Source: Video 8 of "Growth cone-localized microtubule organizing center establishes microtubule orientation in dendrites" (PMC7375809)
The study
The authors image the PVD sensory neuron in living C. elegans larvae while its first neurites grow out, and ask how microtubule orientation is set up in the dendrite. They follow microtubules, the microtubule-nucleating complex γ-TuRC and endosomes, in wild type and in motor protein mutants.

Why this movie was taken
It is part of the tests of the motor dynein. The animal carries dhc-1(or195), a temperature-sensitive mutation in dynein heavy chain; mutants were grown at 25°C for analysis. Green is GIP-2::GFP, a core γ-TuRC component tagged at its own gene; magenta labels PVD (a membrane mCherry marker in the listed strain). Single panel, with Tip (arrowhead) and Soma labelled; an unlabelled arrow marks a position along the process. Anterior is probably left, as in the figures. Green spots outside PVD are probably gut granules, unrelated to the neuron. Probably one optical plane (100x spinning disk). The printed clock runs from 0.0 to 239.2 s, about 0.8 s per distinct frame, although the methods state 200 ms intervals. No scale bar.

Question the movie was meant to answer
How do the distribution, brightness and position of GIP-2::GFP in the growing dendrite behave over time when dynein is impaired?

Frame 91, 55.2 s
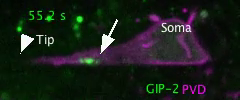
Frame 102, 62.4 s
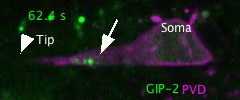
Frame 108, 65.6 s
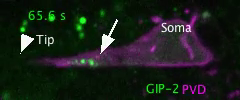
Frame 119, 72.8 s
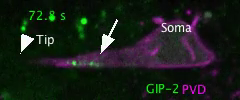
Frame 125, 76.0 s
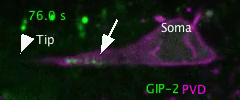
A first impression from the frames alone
Several γ-TuRC units run tipward, stop just short of a dendrite swelling, and return to the site they left. Seen: from about 50 s the single GIP-2 focus strings out. By 72.8 s the brightest unit is about two cluster lengths nearer the tip, and by 76.0 s the leading row reaches the soma-side edge of the swelling. By 96-98 s the units are back near the start, against or beyond the drift of soma and granules. Known: in wild type the cluster is reported to stay near the growing tip. Inference: a large round trip ending at the same place is hard to explain by free diffusion. It suggests competing plus- and minus-end motors on tracks that end near the swelling, a moving microtubule array, or an elastic anchor. It also shows that vigorous bidirectional movement remains in this dynein allele.

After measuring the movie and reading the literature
Microtubule-making units leave, turn back, and rejoin
In one growing worm nerve branch with a weakened dynein motor, about half of the material that starts new microtubules travels about 2 micrometres towards the tip and then comes back close to where it started, an event the authors already plot in their own figure.

What could not be tested comes first. This is one round trip in one dhc-1(or195) cell, with no microtubule or dynein marker, so the motors are untested. An automatic count of directed runs did not exceed shuffled frames in this movie, wild type or unc-116, so the claim rests on a few bright tracks, not on run numbers.

PVD's first dendrite is built around a moving cluster of gamma-TuRC on endosomes. The source holds that kinesin-1 scatters and advances these units and dynein gathers them. The first reader saw units in a dynein mutant run towards the tip, stop at a swelling and come home.

The movement is there. After subtracting drift, two units leave the focus at about 53 and 62 s and gather about 20-25 px tipward near 75 s, and one bright peak then travels back from 77 to 93 s. A blind linker recovers that return with either drift reference. The brightest front peak is ordered in time on both legs, while the main focus before departure shows no drift. Front-zone signal rises ninefold and returns to baseline. It comes home within 1 px by the soma but 1.5 px off by a gut granule, so 'the same place' means within about 2 px. About half of the signal never left. The turning point is only roughly at the swelling: the main unit turns about 2 px short of its edge, and a faint leader enters it.

The simplest reading is ordinary bidirectional transport: kinesin-1 out, residual dynein back, in a temperature-sensitive allele. By eye, wild-type video 6 contains a smaller loop and unc-116 video 7 does not. But dendritic polarity is reversed or mixed in many dhc-1 animals, and dhc-1 alleles have tip microtubule loops that grow and collapse in another neuron, DA9. Either could bring units back without dynein. Tracks ending at the swelling remain conjecture.

The authors have already published this event. Fig. 6f1 is a kymograph of this cell with the same diamond, f2 shows the unit out at 80 s and the signal back by 100 s, and H plots the rise and fall. Other dhc-1 animals are in Fig. 4-figure supplement 2C. Their words are 'repeated dispersal' without a stable cluster.

What they leave unsaid is that here a dispersed unit does get back. Whether that is general needs returns counted in many animals, with acute dynein removal and a microtubule marker. As it stands, it is a modest footnote to a plotted result.

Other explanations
1. Microtubule shrinkage or buckling carries the units back (about 20%). For: dhc-1 alleles including or195 show dendrite-tip microtubule loops, and repeated loop growth and collapse was filmed in wy743 (PMC5399302); the turn lies near the tip-side swelling. Against: that is DA9; a small loop was seen in only 15% of L2 larvae; no tubulin channel here; and other puncta stay near x=84-90 while the bright unit returns, so it is not a rigid shift.
2. Return by kinesin on oppositely oriented microtubules (about 13%). For: reversed or mixed polarity in many dhc-1 animals. Against: nothing here shows the tracks; untested rather than contradicted.
3. Elastic tether to the unit left behind (about 3%). For: it comes back close to its origin. Against: the return is roughly steady, without a fast start and slow end (inference), and the match to origin is only to about 2 px.
4. Free diffusion, drift, or stationary units entering and leaving focus (about 4%). For: run counts do not exceed shuffled frames, and focus changes at 62-76 s, when magenta brightens. Against: bright-peak order is non-random on both legs with either reference; MSD is superdiffusive; front signal rises and returns to baseline.
5. Display artefact: only the known duplicated frames. The cluster saturates (255) before about 55 s, but sampled frames during the runs peak at 210-242.

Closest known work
PMC7375809 (opened), the source: same cell and same event, plotted in Fig. 6F and H. What it leaves unsaid is that the dispersed units return as a directed run in this mutant.
PMC9714909 (opened in passages): dynamic GIP-2 puncta overlapping RAB-11 in the distal PVD dendrite, and cluster width in ptrn-1 and noca-2; no dynein-mutant round trips in the passages read.
PMC5399302 (opened in passages): dhc-1 alleles including or195 give dendrite-tip microtubule loops in DA9, with growth and collapse filmed in wy743, and transport towards the tip reduced in two alleles. Same protein, different neuron, cargo and stage; supports rival 1.
PMC10662051 (not opened, search opening only): purified dynein and kinesin on vesicles are enough to give runs, pauses and reversals. A lead, not a test.
What is left as new: only the remark that the return leg persists, from one event that is already in print.

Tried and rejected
A first kymograph (rows 62-82, green minus magenta) lost the return; a second (rows 66-80) missed the units; rows 60-72 recovered them. Swelling template tracking jumped and was replaced by a profile peak. A nearest-peak linker stopped the return at 84 px on a dim stationary spot, so a waypoint-guided track was used and then checked with a blind linker and a linker-free order test. Rejected as evidence: automatic run counts, which do not beat shuffled frames in any of the three movies, and exact (within 1 px) return, which fails with the granule reference. Speeds were not compared between genotypes because the wild-type scale was not calibrated.

